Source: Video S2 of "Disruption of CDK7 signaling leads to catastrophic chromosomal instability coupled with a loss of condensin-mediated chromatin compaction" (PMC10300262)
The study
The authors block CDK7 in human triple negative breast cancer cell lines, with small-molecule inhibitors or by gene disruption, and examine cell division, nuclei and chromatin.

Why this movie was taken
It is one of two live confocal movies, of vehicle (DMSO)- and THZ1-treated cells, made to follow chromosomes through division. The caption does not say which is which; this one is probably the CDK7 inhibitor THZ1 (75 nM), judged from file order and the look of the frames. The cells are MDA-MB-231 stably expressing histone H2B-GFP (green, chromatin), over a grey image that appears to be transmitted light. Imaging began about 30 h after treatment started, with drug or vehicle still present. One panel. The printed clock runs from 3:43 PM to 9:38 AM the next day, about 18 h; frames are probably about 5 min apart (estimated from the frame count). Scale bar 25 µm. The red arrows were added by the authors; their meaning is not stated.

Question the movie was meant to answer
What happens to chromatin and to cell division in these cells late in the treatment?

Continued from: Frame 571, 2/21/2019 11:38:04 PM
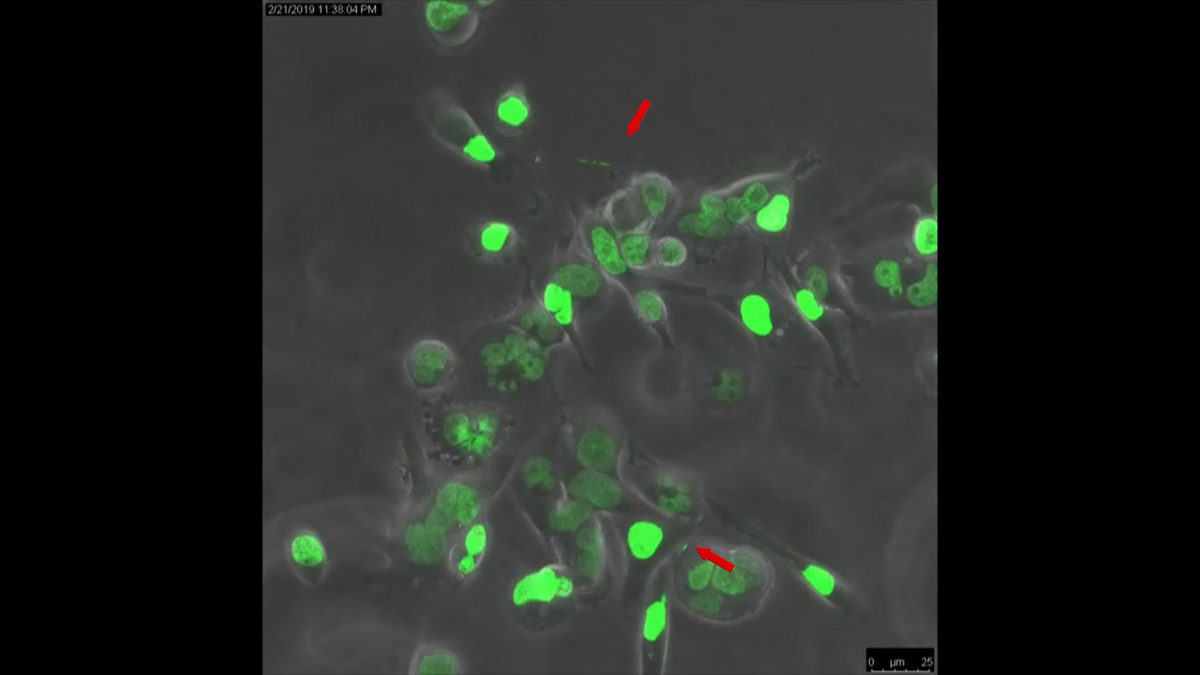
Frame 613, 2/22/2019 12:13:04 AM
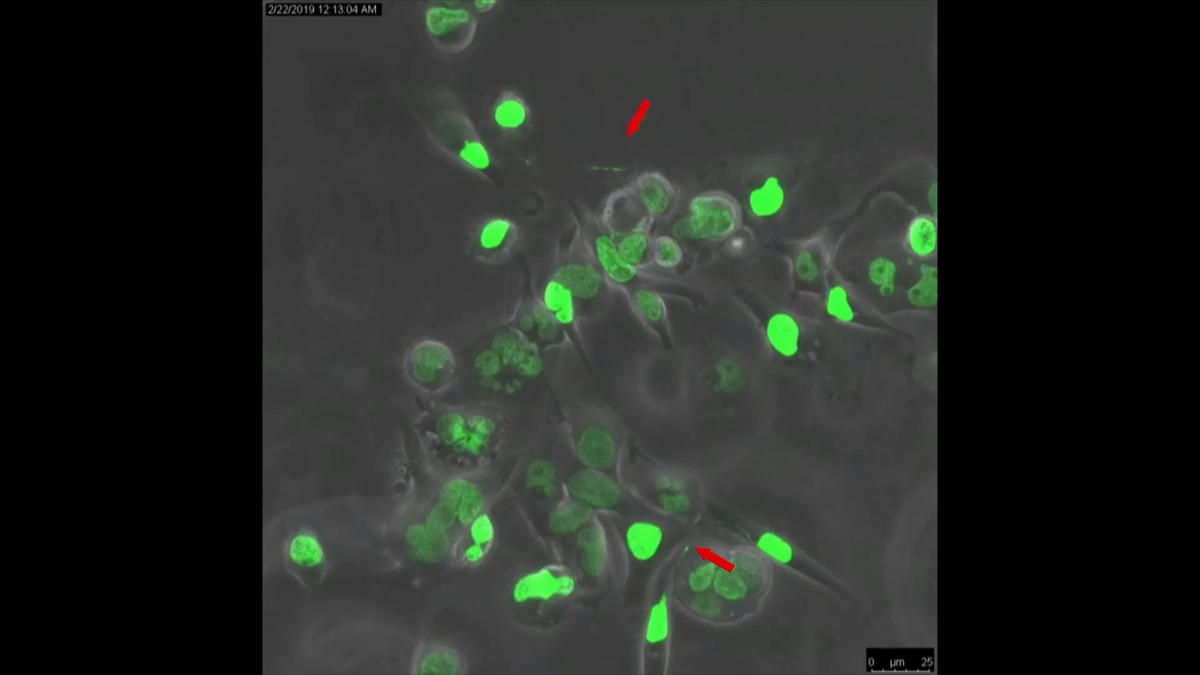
The multinucleated cell in the right-hand cluster has contracted into a rounded cell, crowding its dim nuclei together between about 11:43 and 11:53. This resembles mitotic rounding in outline only: its H2B stays lobed and diffuse, with no condensed chromosomes, so loss of spreading or adhesion, or early stress, is more likely. The neighbouring bright nucleus separated from it and lost its deep notch, keeping only a knob, supporting overlap and temporary deformation over segregation. The small nucleus that had lain beneath it is no longer visible, and a refractile sphere without H2B lies nearby. That small cell may have died or been drawn into the contracted one; the frames do not show which.

The upper sister of the former trio reversed: its nucleus travelled steadily about 24 µm back along the cell's long process, leaving a process behind it. It still trails a faint H2B strand along the process it is retracing. The rod and teardrop nucleus barely responded, as expected if the tether had gone slack or is broken nearer the rod.

The upper thread drifted only about 6 µm back toward the vacuolated cell. Two other bright cells crawled about 15 µm each. I see no mitosis.

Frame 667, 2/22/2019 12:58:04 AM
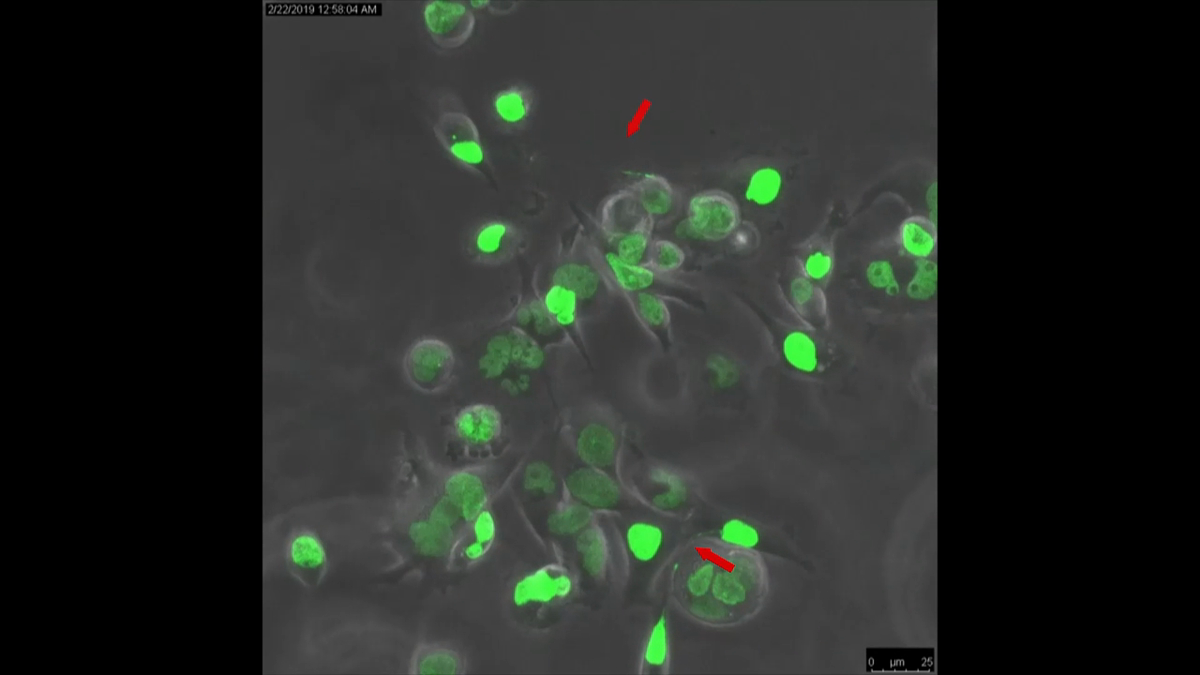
The upper sister of the lower bridge still carries a strand of its unresolved chromatin. As its cell crawled about 17 µm back toward the H2B rod, the fine H2B thread on its near side grew clearer, pointing toward the rod, although I cannot see continuity. The rod and teardrop nucleus moved about 9–10 µm together the other way, again fitting a tether or shared cytoplasm.

In the upper left, the remaining sister of the upper bridge is being moulded around a neighbour. As the dim oval cell beside it rounded up, from about 12:18, the bright nucleus shortened and then flattened into a cap against it, its micronucleus-like speck standing clear from about 12:30. The dim cell's faint H2B is still there, partly covered, so one cell is pressed over or around another.

The formerly four-lobed cell rounded up between about 12:33 and 12:48, leaving its ragged margin behind. Its chromatin is crowded and clumped but forms no plate, so detachment or stress is likelier than mitosis; attempted mitotic entry remains possible.

In the right-hand cluster, a bright nucleus squeezed about 20 µm past a dim cell, becoming notched and then compact again, showing deformation by migration. The upper thread drifted about 15 µm back to the vacuolated cell. I see no division.

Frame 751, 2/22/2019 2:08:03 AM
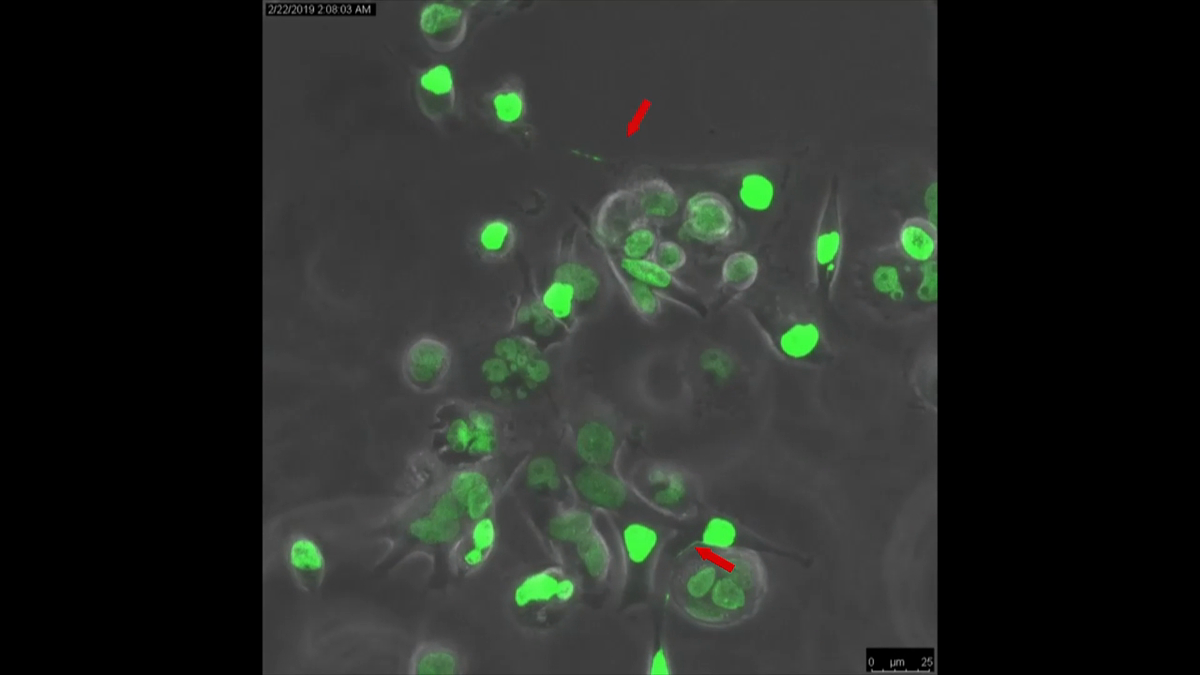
The lower sisters probably still share a long bridge. A fine H2B strand at the upper sister curves around the large multinucleated cell toward the rod, and by about 2 AM a short faint strand also trails from the rod toward the teardrop nucleus. The upper nucleus crawled about 10 µm, while the rod and the teardrop nucleus moved roughly 15 µm the other way. This favours a stretched tether, though I cannot trace it unbroken.

In the upper left, the capped pair of cells turned over: the bright nucleus swung about 34 µm to the far side of its dim, rounded neighbour, still pressed against it, so its flattened shape comes from contact rather than condensation.

The upper thread travelled steadily about 24 µm toward the upper bright pair. It looks beaded and lies in line with specks near that pair, so it may be carried within a thin cellular strand.

In the right-hand cluster, a dim cell crawled off about 29 µm and rounded up. The bright nucleus it left, the departing sister of the upper bridge, elongated, and its small lobe now appears as a separate micronucleus-like body, although a thin link or overlap could be hidden.

The rounded four-lobed cell respread with its lobes loosened and its margin ragged, weakening my suggestion of attempted mitotic entry. I see no division.

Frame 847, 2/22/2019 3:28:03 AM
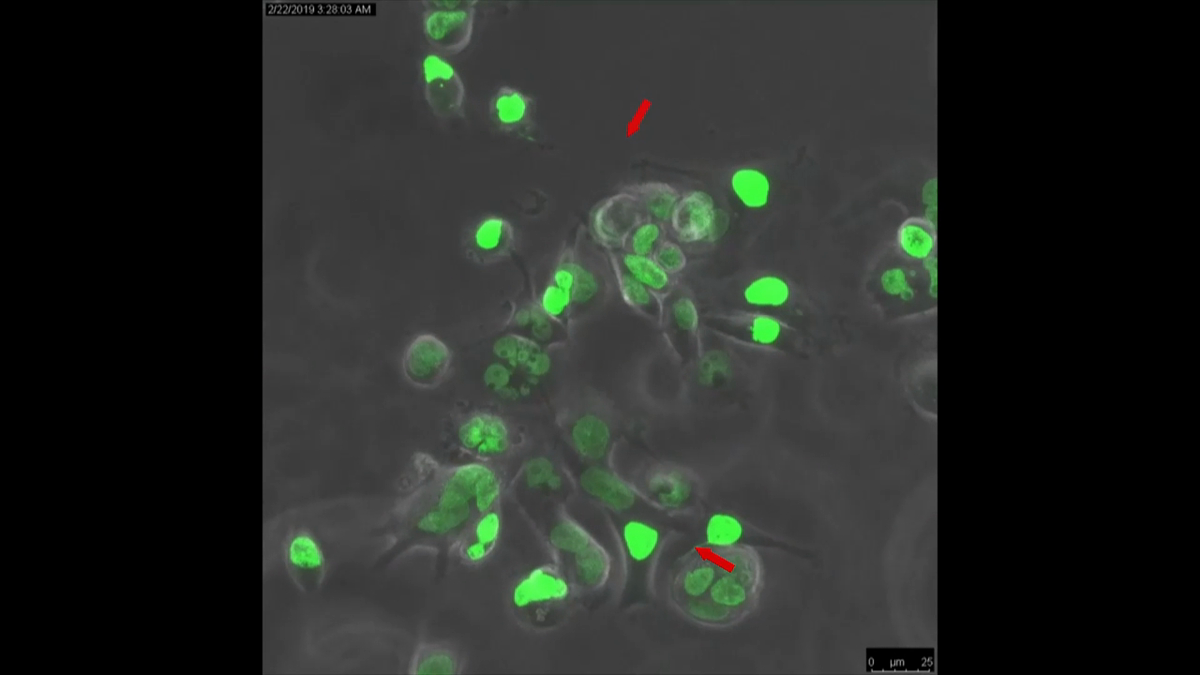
Tension along the lower bridge now seems to run mainly through the departing sister. Between about 2:38 and 2:58 a faint H2B strand joined the rod to the teardrop nucleus's tail, the clearest sign yet that the rod belongs to that sister's drawn-out chromatin. The teardrop nucleus left the field by about 2:48, and the rod followed about 30 µm the same way before leaving too. The upper sister barely moved while its H2B strand faded, so its end has probably released or thinned beyond detection.

The upper thread moved about 28 µm, mostly from 2:58 to 3:13, to the specks beside the upper bright cell, consistent with retraction along a thin cellular strand.

In the right-hand cluster, the bright cells slid past each other. The nucleus of the upper bridge's departing sister grew several small blebs, then became compact; its micronucleus-like body is no longer separate, so my earlier reading may have mistaken a lobe for a micronucleus. The dim cell that had rounded respread into a spindle and crawled about 30 µm, showing that its rounding was reversible and not mitotic. The four-lobed cell rounded again, still clefted. I see no division.

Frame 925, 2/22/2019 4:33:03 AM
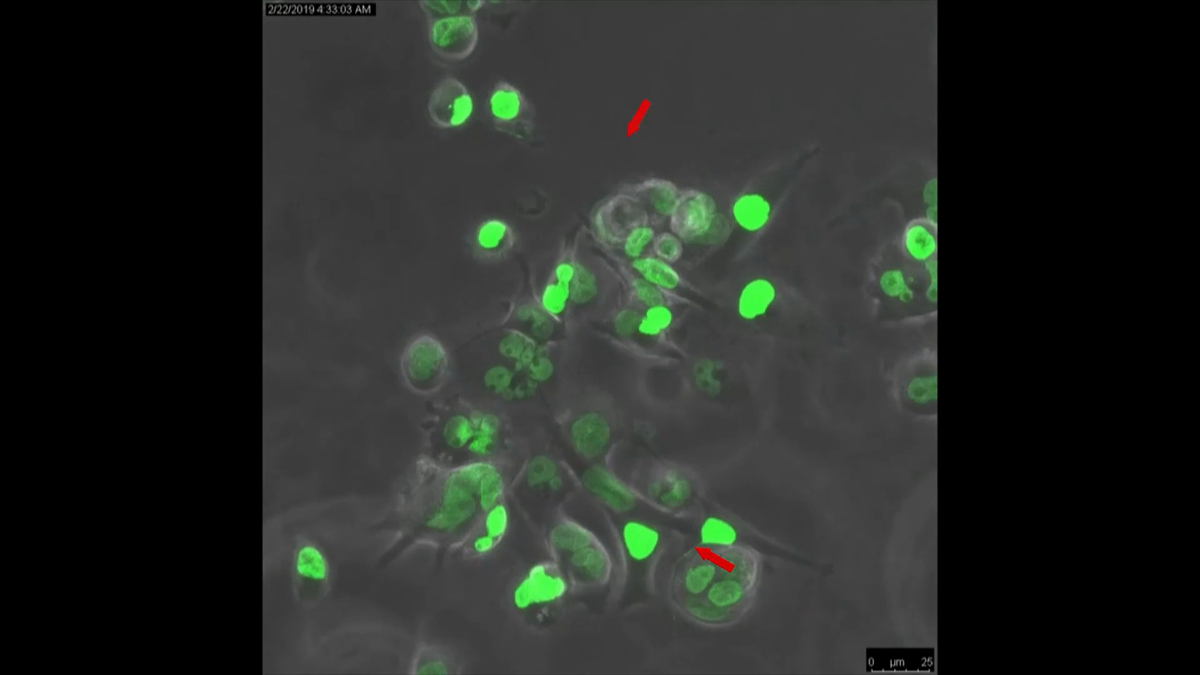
The cells stay motile in interphase, and migration is still bending their abnormal nuclei. In the right-hand cluster, a bright cell crawled about 50 µm, mostly between 3:38 and 4:08, until it lay against the dim spindle cell. That cell's nucleus had shifted about 25 µm in the same direction, so the two came together by migration. The bright nucleus became bilobed during contact, without chromosome alignment or segregation, suggesting squeezing of interphase chromatin.

In the upper left, the bright nucleus bent into a crescent and swung around a rounded body that still holds faint H2B, so this is probably the dim neighbour rather than a vacuole. Known from other work, a crescent outer nucleus around a rounded inner cell marks cell-in-cell structures, although MDA-MB-231 cells lack E-cadherin and form them efficiently when it is restored (PMC10907354); tight overlap of two cells would look alike here. The H2B speck stayed beside the crescent, probably a micronucleus.

The four-lobed cell respread after about 3:38, its margin ragged and its lobes loosened, again arguing against mitosis. The upper thread stayed beside its bright cell but faded, perhaps through focus. The upper sister of the lower bridge shows no H2B strand, consistent with release. I see no division.

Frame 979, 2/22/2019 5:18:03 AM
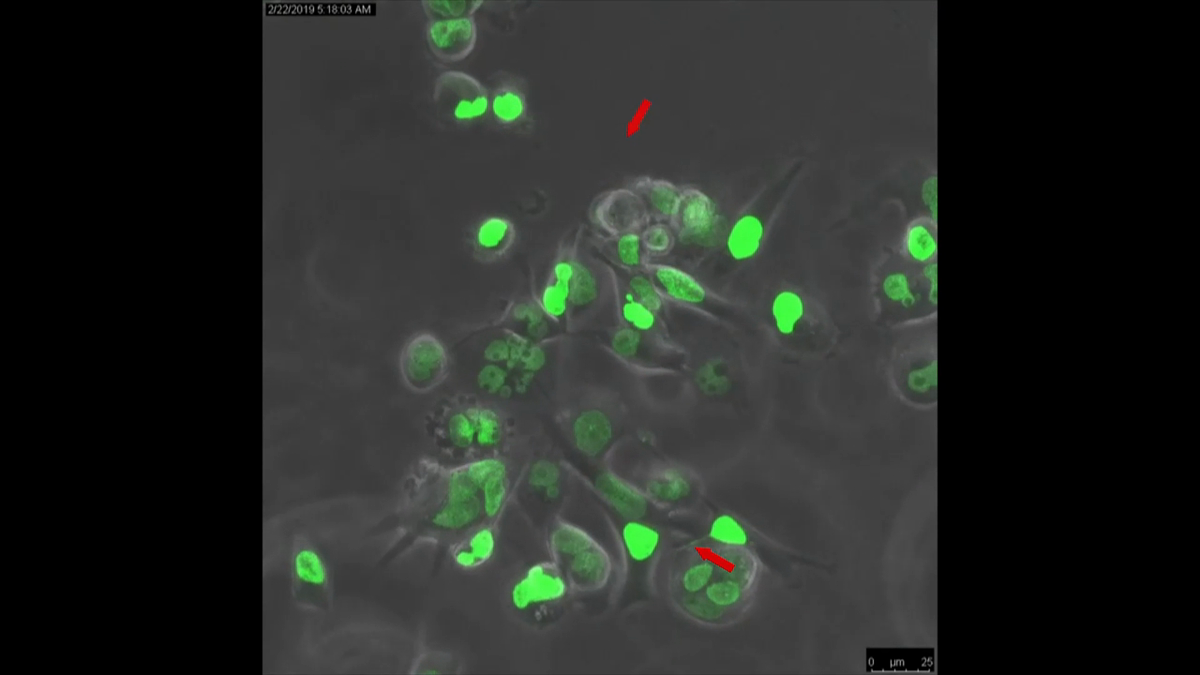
Migration through a crowded group is again remodelling interphase chromatin. Below the vacuolated cells, a bright nucleus shifted about 7 µm among dim neighbours and sprouted small H2B lobes from about 4:53. By 5:18 one had become a knob on a narrow neck, so it may be a bleb or a micronucleus forming; its fate is uncertain, because similar blebs were taken back earlier. The dim nucleus it overlapped came clear, and the spindle-shaped nucleus above slid about 12 µm along its cell's axis.

The two bright cells beside the group crawled 11–15 µm; one nucleus elongated and the other formed a blunt tail, consistent with pulling or squeezing. In the upper left cell, the crescent nucleus became bilobed gradually, without a plate, and its speck is no longer distinct, so I cannot confirm a micronucleus.

The four-lobed cell rounded late, surrounded by bead-like protrusions. Its chromatin drew into two clefted masses, but its repeated rounding and spreading favours stress or unstable adhesion over mitosis. I see no division.

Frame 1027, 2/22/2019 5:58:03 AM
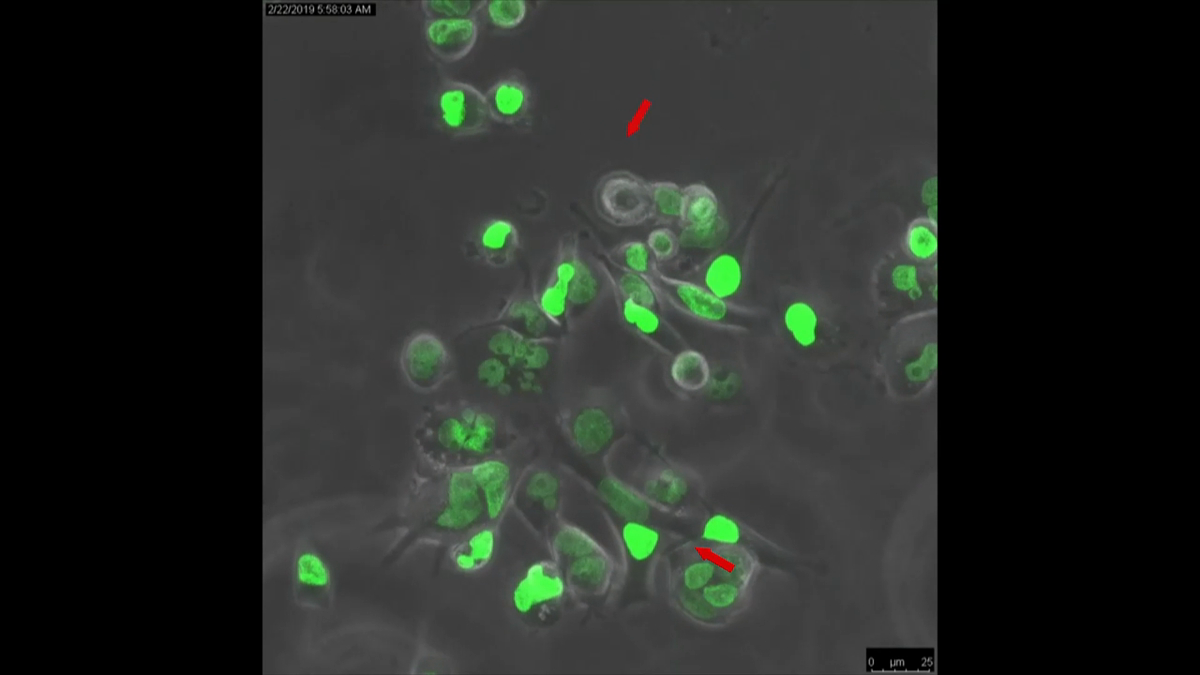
The cells still contract and crawl without entering mitosis. Below the bright nucleus in the central group, a dim, spread cell pulled itself into a sphere, mostly between about 5:28 and 5:38. Its nucleus moved about 30 µm, and a thin process still runs back toward where it came from. The H2B stays diffuse, without condensed chromosomes, so its rear adhesions probably let go and the cell contracted toward its front; early death cannot be excluded.

The neighbouring nucleus has taken back its necked knob, leaving a smoother lobe. This favours a reversible bleb over the forming micronucleus I suggested, though overlap could hide it.

A bright cell travelled about 19 µm along its long process to the spindle cell, whose nucleus slid about 13 µm. In the upper left, the bright nucleus swung further around its dim, rounded neighbour. The four-lobed cell respread, its two masses loosening into several lobes, which again argues against mitosis.

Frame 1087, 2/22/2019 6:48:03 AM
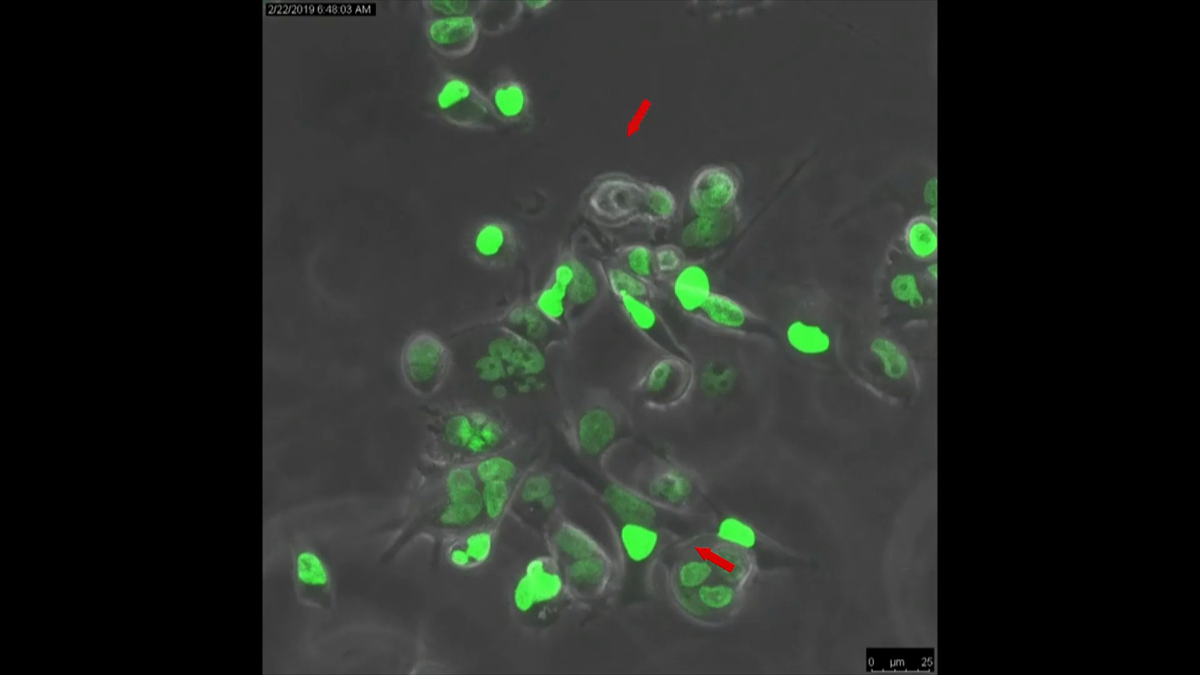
Loss of adhesion in these cells still looks recoverable in one case and is turning into death in another. The dim cell that had pulled into a sphere flattened from about 6:38, its nucleus becoming oval and clear beside a curved margin, which weakens early death and again separates rounding from mitosis. By contrast, the small rounded cell near the vacuolated one has lost about a third of its H2B signal since 5:58, while its outline turned crumpled and refractile, so this cell is probably dying.

In the central group, two cells slid past each other: the large bright nucleus moved about 15 µm and the spindle nucleus about 10 µm the opposite way. The lobed bright nucleus nearby was drawn into a teardrop along its cell's long process, so traction or squeezing is probably shaping it. A dim cell let go of its rounded neighbour by about 6:13 and contracted against the vacuolated cell.

In the upper left cell, the nucleus compacted into a cap at one end as the cell elongated. A faint H2B streak beside it may be the old bridge thread. The large nucleus below the four-lobed cell now shows about four lobes without condensation or a plate, so deepened clefts or focus explain it better than segregation. I see no division.

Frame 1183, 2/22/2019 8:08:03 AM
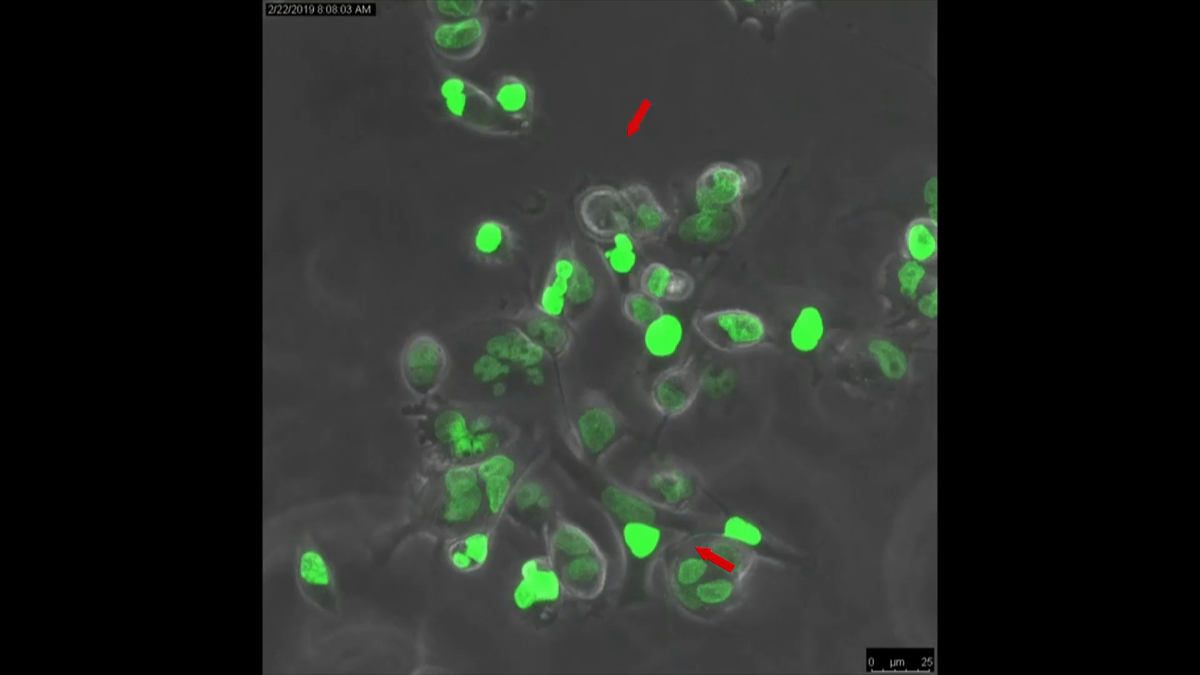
One cell has died. The small rounded cell near the vacuolated pair lost its remaining H2B, mostly between about 7:13 and 7:38, and became a granular, refractile body by 8:08, without a plate or separating chromosomes beforehand. Loss of nuclear signal with a collapsing outline fits death in interphase; its type cannot be read here.

Releasing a process reshapes the nucleus, supporting my earlier reading that traction or squeezing drew it into a teardrop. The bright teardrop cell in the central group lost its long process between about 6:58 and 7:13; its H2B shortened into a lobed body with a small bleb. The cell then moved about 26 µm to the vacuolated cells, mostly after 7:38, and its nucleus is now bilobed without ever forming a plate, so this is probably deformation of interphase chromatin.

The large bright nucleus slid about 25 µm off the spindle cell, mainly after 7:13, and the spindle cell shortened. The bright nucleus beyond pushed out a knob by 7:38 and took it back, another reversible bleb.

The dim cell that had flattened spread further, then rounded again after 7:53, so its recovery was not lasting. In the upper left cell, the nuclear cap became two lobes joined at a waist. The four-lobed cell's clumps spread apart again beneath a ragged margin. I see no mitosis.

